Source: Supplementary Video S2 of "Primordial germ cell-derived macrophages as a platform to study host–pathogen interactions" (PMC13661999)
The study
The authors differentiate cultured chicken primordial germ cells into macrophage-like cells (PGCdMs) and use CRISPR/Cas9 in the parental germ cells to make gene-edited versions. MyD88 is an adapter protein used by pattern recognition receptors.

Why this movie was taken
It is a live time-lapse of MyD88 knockout PGCdMs (label: KO-PGCdMac) given pHrodo Red yeast (zymosan) particles. The cells come from the MAC-Green line, so green is eGFP driven by CSF1R regulatory elements, a myeloid reporter. Red/orange is pHrodo, a dye that fluoresces at low pH, as in phagosomes. Grey is the transmitted-light (phase) image. A single merged view is shown; frames are labelled Scene1 and Scene2, apparently two fields played one after the other. The printed counters (Phase, EGFP, pHrSE) read 0 in the first frame and 150 in the last; their unit is not given and they may be image numbers. No scale bar is visible, and no caption is available.

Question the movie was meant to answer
Do macrophage-like cells lacking MyD88 take up yeast particles, and how do the cells and the red signal behave over time?

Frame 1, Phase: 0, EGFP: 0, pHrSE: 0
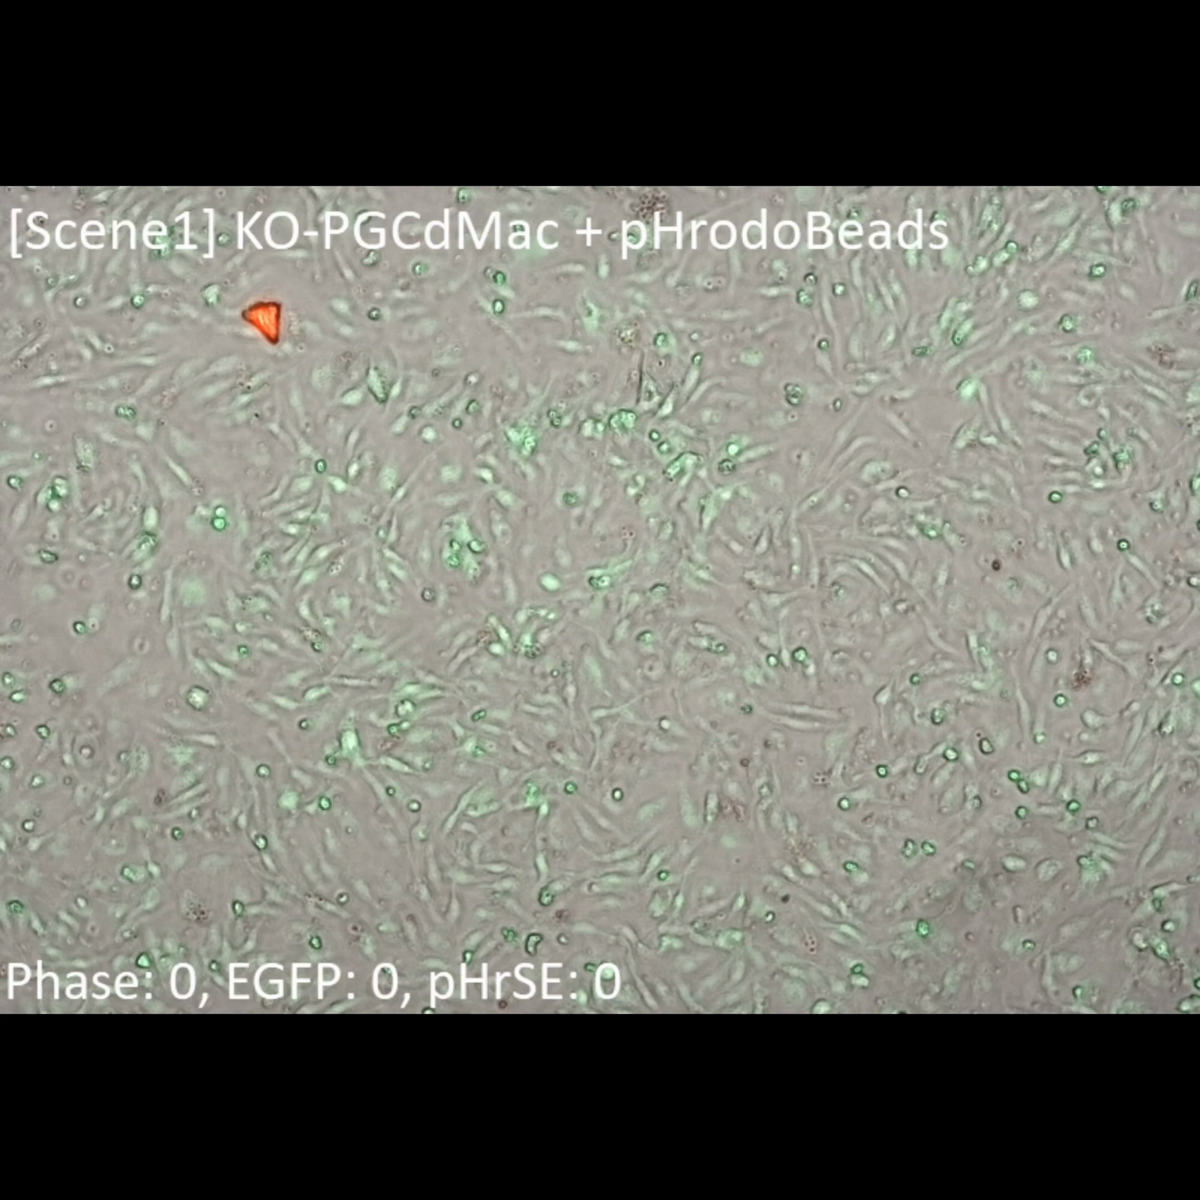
These chicken macrophage-like cells, derived from primordial germ cells, have been given yeast-wall particles (zymosan) but show no clear acidified cargo yet. A macrophage normally binds such particles through surface receptors, wraps them in actin-driven membrane and seals them into a phagosome, which proton pumps then acidify as it fuses with endosomes and lysosomes. pHrodo brightens on that last step, so it reports uptake plus acidification, not binding alone. MyD88 relays Toll-like receptor signals to NF-κB and cytokine genes; it is not itself an engulfment receptor. In mammalian macrophages its loss blunts inflammatory responses, while effects on phagosome maturation are debated. The knockout therefore asks whether engulfment and acidification can proceed without this adapter.

The cells form a dense adherent layer, mostly elongated or spread, with scattered rounded cells that may be loosely attached, dividing or dying. CSF1R-driven eGFP is widespread but uneven, supporting myeloid identity, with rounded and clustered cells often brightest, partly because they are thicker. Small granular clumps among the cells are probably zymosan, with at most faint pHrodo signal. The single intense pHrodo object is angular and larger than the cells, so it is probably a dye-bearing aggregate or debris rather than a phagosome, and a poor measure of uptake.

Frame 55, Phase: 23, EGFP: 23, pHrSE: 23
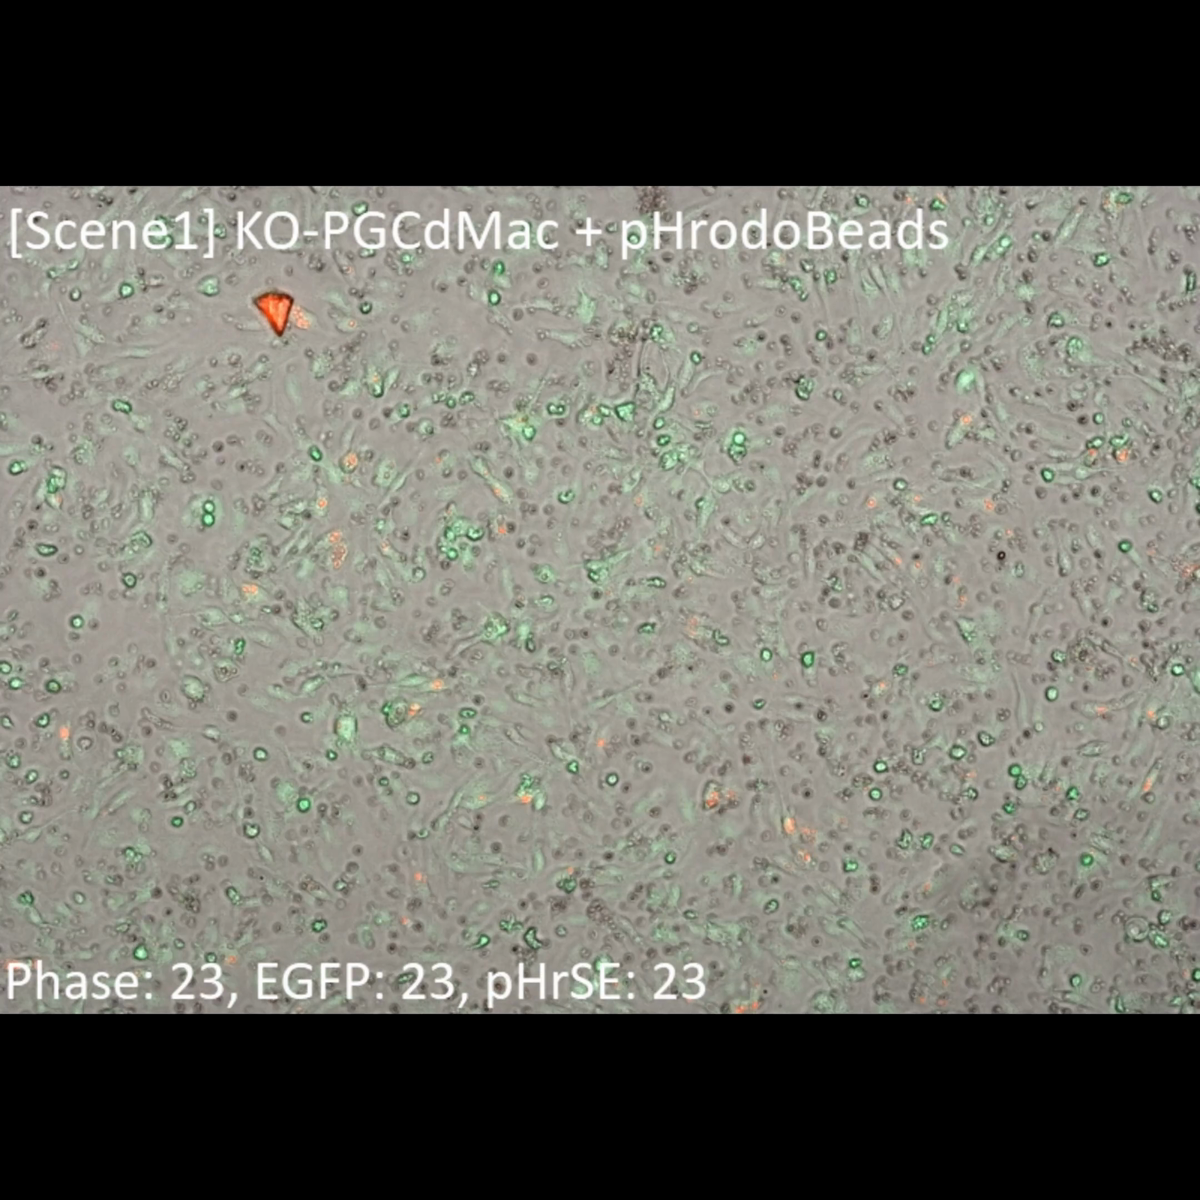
The MyD88-knockout cells have begun taking up yeast particles and acidifying them, so neither step strictly needs this adapter. Small, dark, eGFP-negative spheres arrive over the layer between about counts 3 and 8 and are widespread by 23. They are almost certainly the zymosan settling out of the medium: the same spheres appear in the companion wild-type culture given these particles and are absent from knockout cultures given only LPS. Contact with the cells therefore starts late and is staggered. One granular clump present at the start glows clearly by about count 8 beside an eGFP-positive cell, as expected of early-settled particles being taken up.

pHrodo signal follows particle arrival: a few faint spots by about count 8 to 10, then some 40 sites by 23, with early sites persisting and brightening. The spots form granular clusters within or against cells, as expected for several phagosomes per cell, while most free spheres stay dark, so the dye is reporting acidification. Recognition probably runs through receptors such as scavenger or complement receptors. Only a minority of cells are positive so far. Mouse macrophages lacking MyD88 can take up some bacteria poorly yet still mature the phagosomes (PMC8127205), so a slower rate here is possible. Spread cells also look fainter in eGFP and phase, possibly from flattening, focus drift or bleaching.

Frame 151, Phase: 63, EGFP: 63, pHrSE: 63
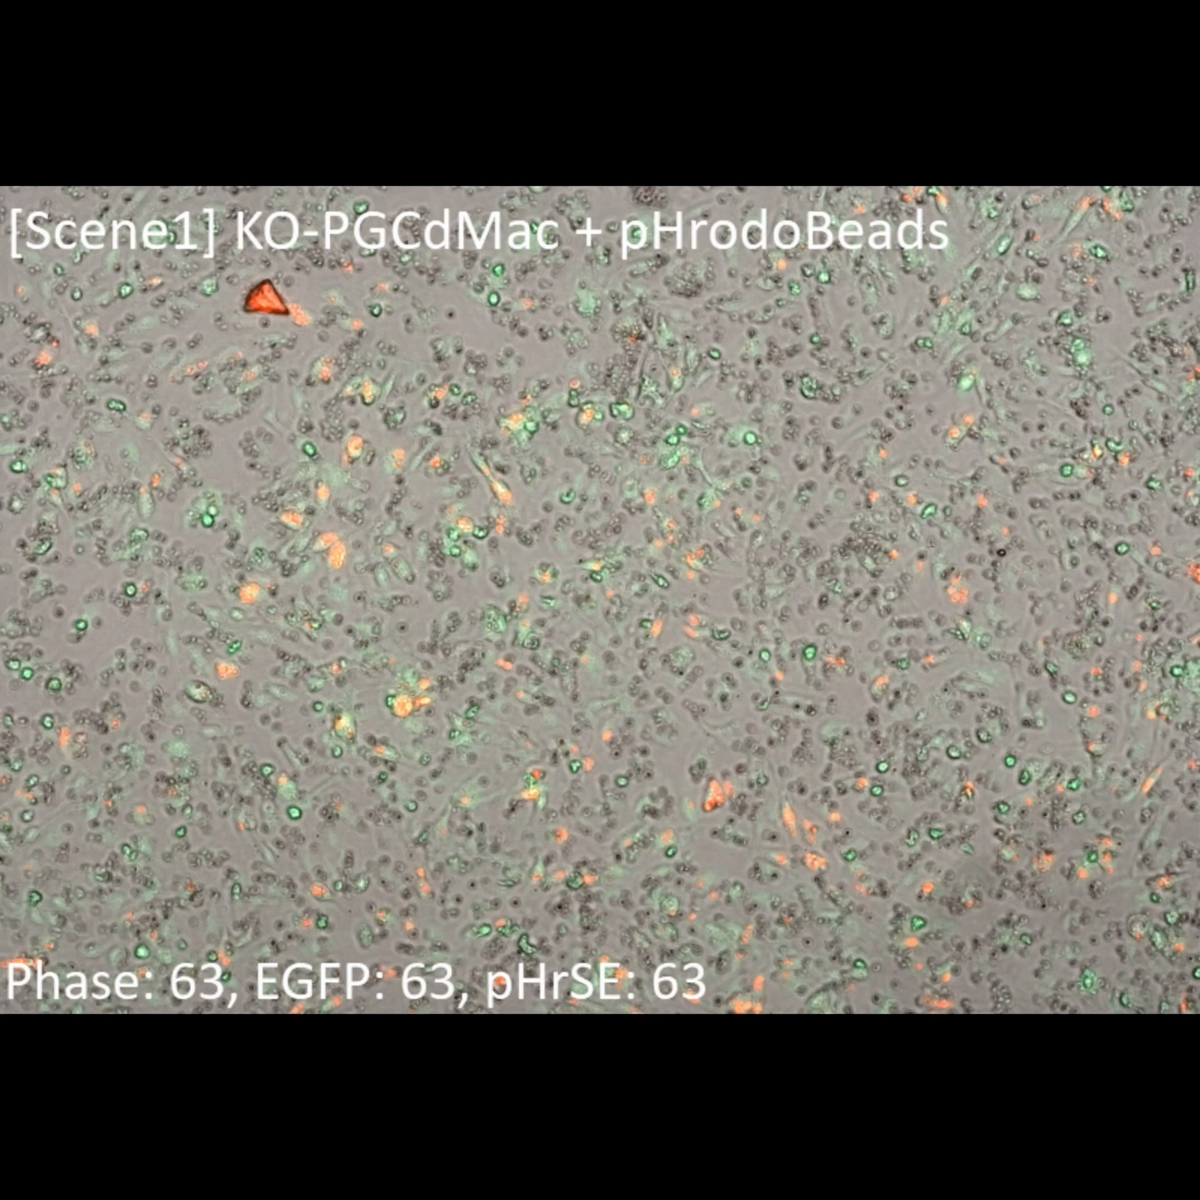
The MyD88-knockout cells keep loading acidified cargo, so uptake without the adapter is sustained rather than a brief early burst. pHrodo-positive sites rise about fourfold from count 23, and early sites brighten mainly up to about count 43, then change less while new ones keep appearing. Such saturation is expected if a cell fills its capacity or clears the particles within reach. Within the earliest cells, separate grains become broad, nearly continuous patches, probably because further phagosomes acidify and crowd together, although phagosome fusion or blur at this magnification could look the same. These cells stay in place and keep their signal, with no obvious wave of cell loss, suggesting that they hold their cargo at low pH.

Some positive cells clearly carry CSF1R-eGFP, but others show little, perhaps because their reporter is weak or masked by pHrodo. Brightly reporting rounded cells often lack cargo, so reporter level alone does not predict uptake. The settled zymosan spheres are now denser, often lined up along or over cells, yet mostly non-fluorescent. Many particles are therefore probably bound to cell surfaces or to the substrate without having entered an acid compartment.

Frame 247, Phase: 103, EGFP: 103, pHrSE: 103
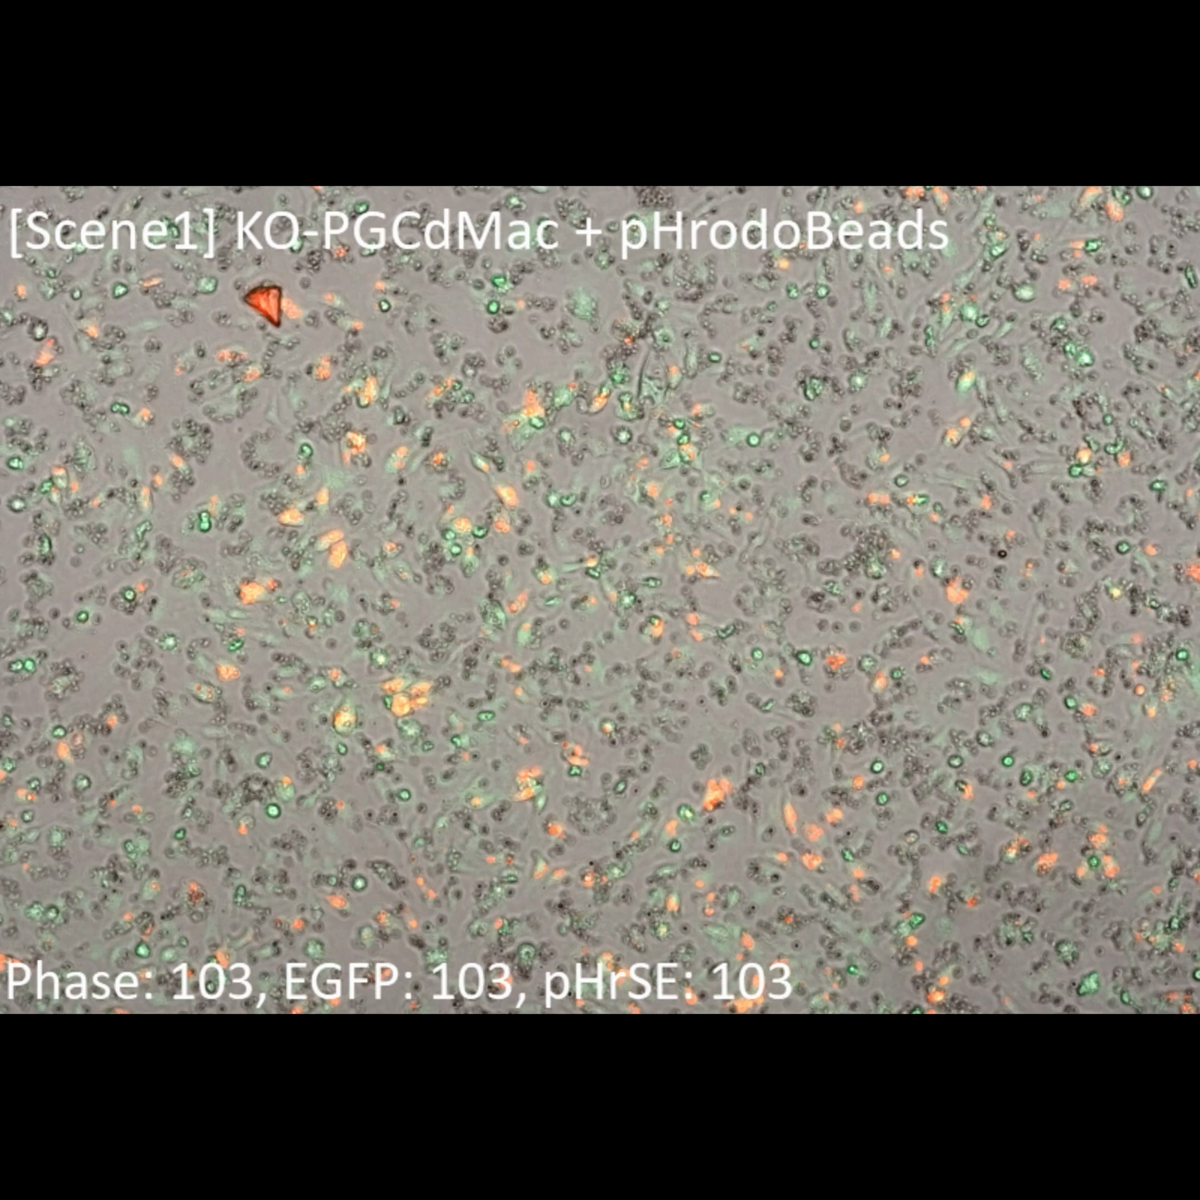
The MyD88-knockout cells have moved from rapid recruitment into slower, local loading. They mostly retain the acidified cargo they already hold, and fewer new cells join: new pHrodo sites appear at roughly a third of the earlier rate. Nearly all bright pHrodo sites persist, and most of the gain comes from growth of sites that were already active. In one group, a granular, eGFP-bearing area beside a loaded cell becomes pHrodo-positive between about counts 73 and 95, giving a tight cluster of loaded cells. Particles probably collect there, or neighbouring cells take up cargo in turn; transfer from a dying cell is also possible but not seen.

Loaded cells still remodel: one drawn out along a thin process pulls it in and becomes compact, so carrying cargo has not frozen its cytoskeleton. The persistent signal fits stable phagolysosomes, since zymosan glucan is digested slowly.

The zymosan spheres left outside acid compartments form chains and clumps, some tracing the margins of spread cells, but remain abundant and non-fluorescent. Uptake is thus slowing while particles are still plentiful, so supply alone is an unlikely limit, although particles fixed out of reach could still matter. The angular object turns in place, supporting loose debris rather than a cell.

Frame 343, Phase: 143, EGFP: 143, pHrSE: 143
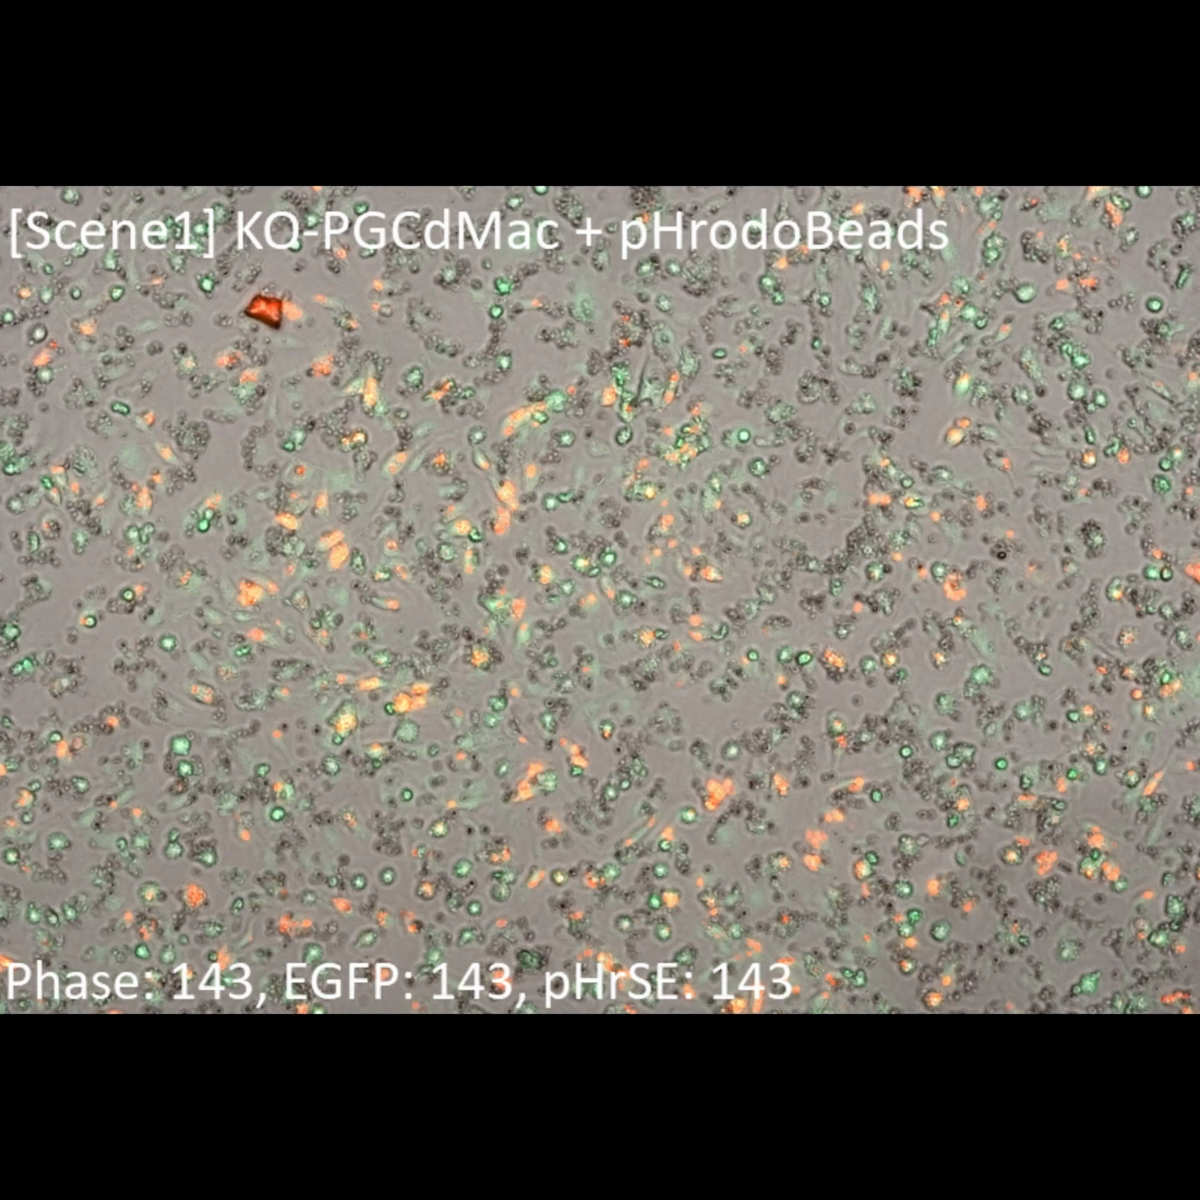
The MyD88-knockout population is now close to a plateau in acidified cargo, while its cells continue to move and change shape. Most established pHrodo sites persist, and only scattered cells join late. The plateau could mean that willing cells are nearly full or that the remaining particles are out of reach; this movie cannot separate the two.

Loaded cells remain active. Beside the tight central group, a cell already carrying pHrodo cargo contracts between about counts 130 and 138 and ends as a compact body at the centre of a rosette of zymosan spheres. The spheres draw in as the cell does, so they are probably stuck to its surface and pulled along by actin-driven contraction. This gives a direct way for cells to gather particles into clumps and leave barer gaps. The central group itself loosens as one member stretches away, and other loaded cells lengthen.

Rounded, often granular eGFP-bright cells become more common from about count 110, some also carrying pHrodo. They switch one by one over tens of counts, which argues against a single focus shift. Rounding thickens the cytoplasm and could raise eGFP without new CSF1R-reporter activity, although induction is possible. Heavy loading, loosened adhesion or early stress could drive it, but no clear lysis is visible.

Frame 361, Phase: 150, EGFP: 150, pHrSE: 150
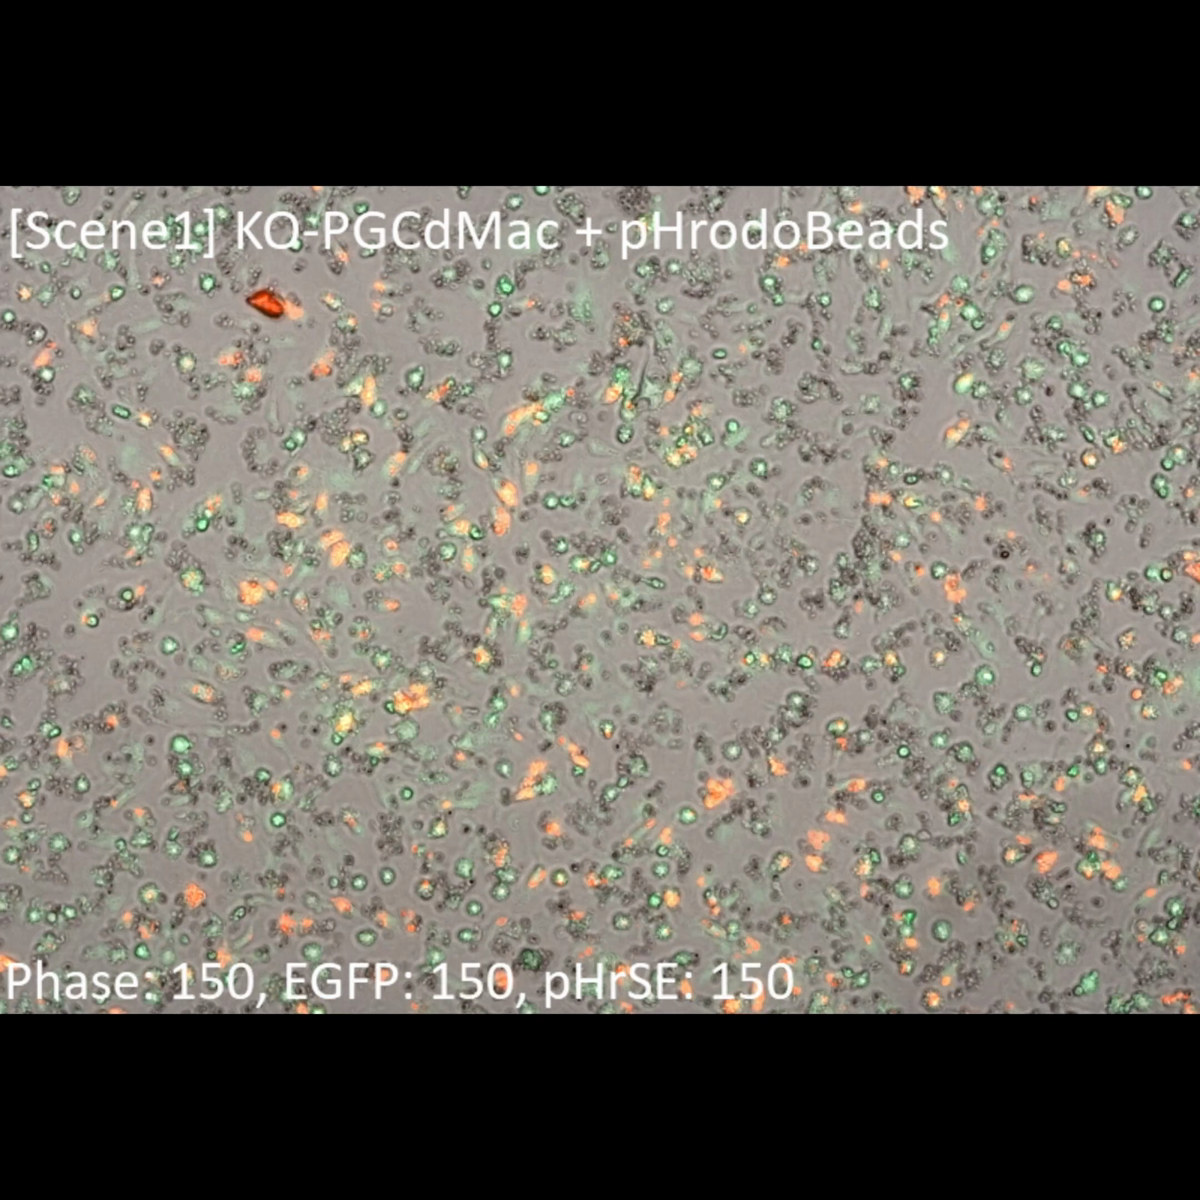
The MyD88-knockout cells finish at their plateau. They hold acidified cargo while still changing shape, and nearly all established pHrodo sites persist, including the large multi-lobed group and the loaded cell beside a granular eGFP-bright partner. Stable low-pH compartments explain this best, although slow cargo turnover balanced by new uptake could look similar.

Change is local. A loaded cell beside the large group contracts, then shifts its outline, and a rounded eGFP-bright cell shows pHrodo at its edge by 150. That could be late acidification or a small loaded neighbour moving against it. One dense chain of dark spheres appears to loosen, so the clumping I described is not one-way and probably reflects weak attachment and jostling by cells.

Overall, this movie shows that MyD88 is not required for uptake or acidification. Whether its loss alters their rate or capacity, or cytokine output, needs wild-type cells and other assays.

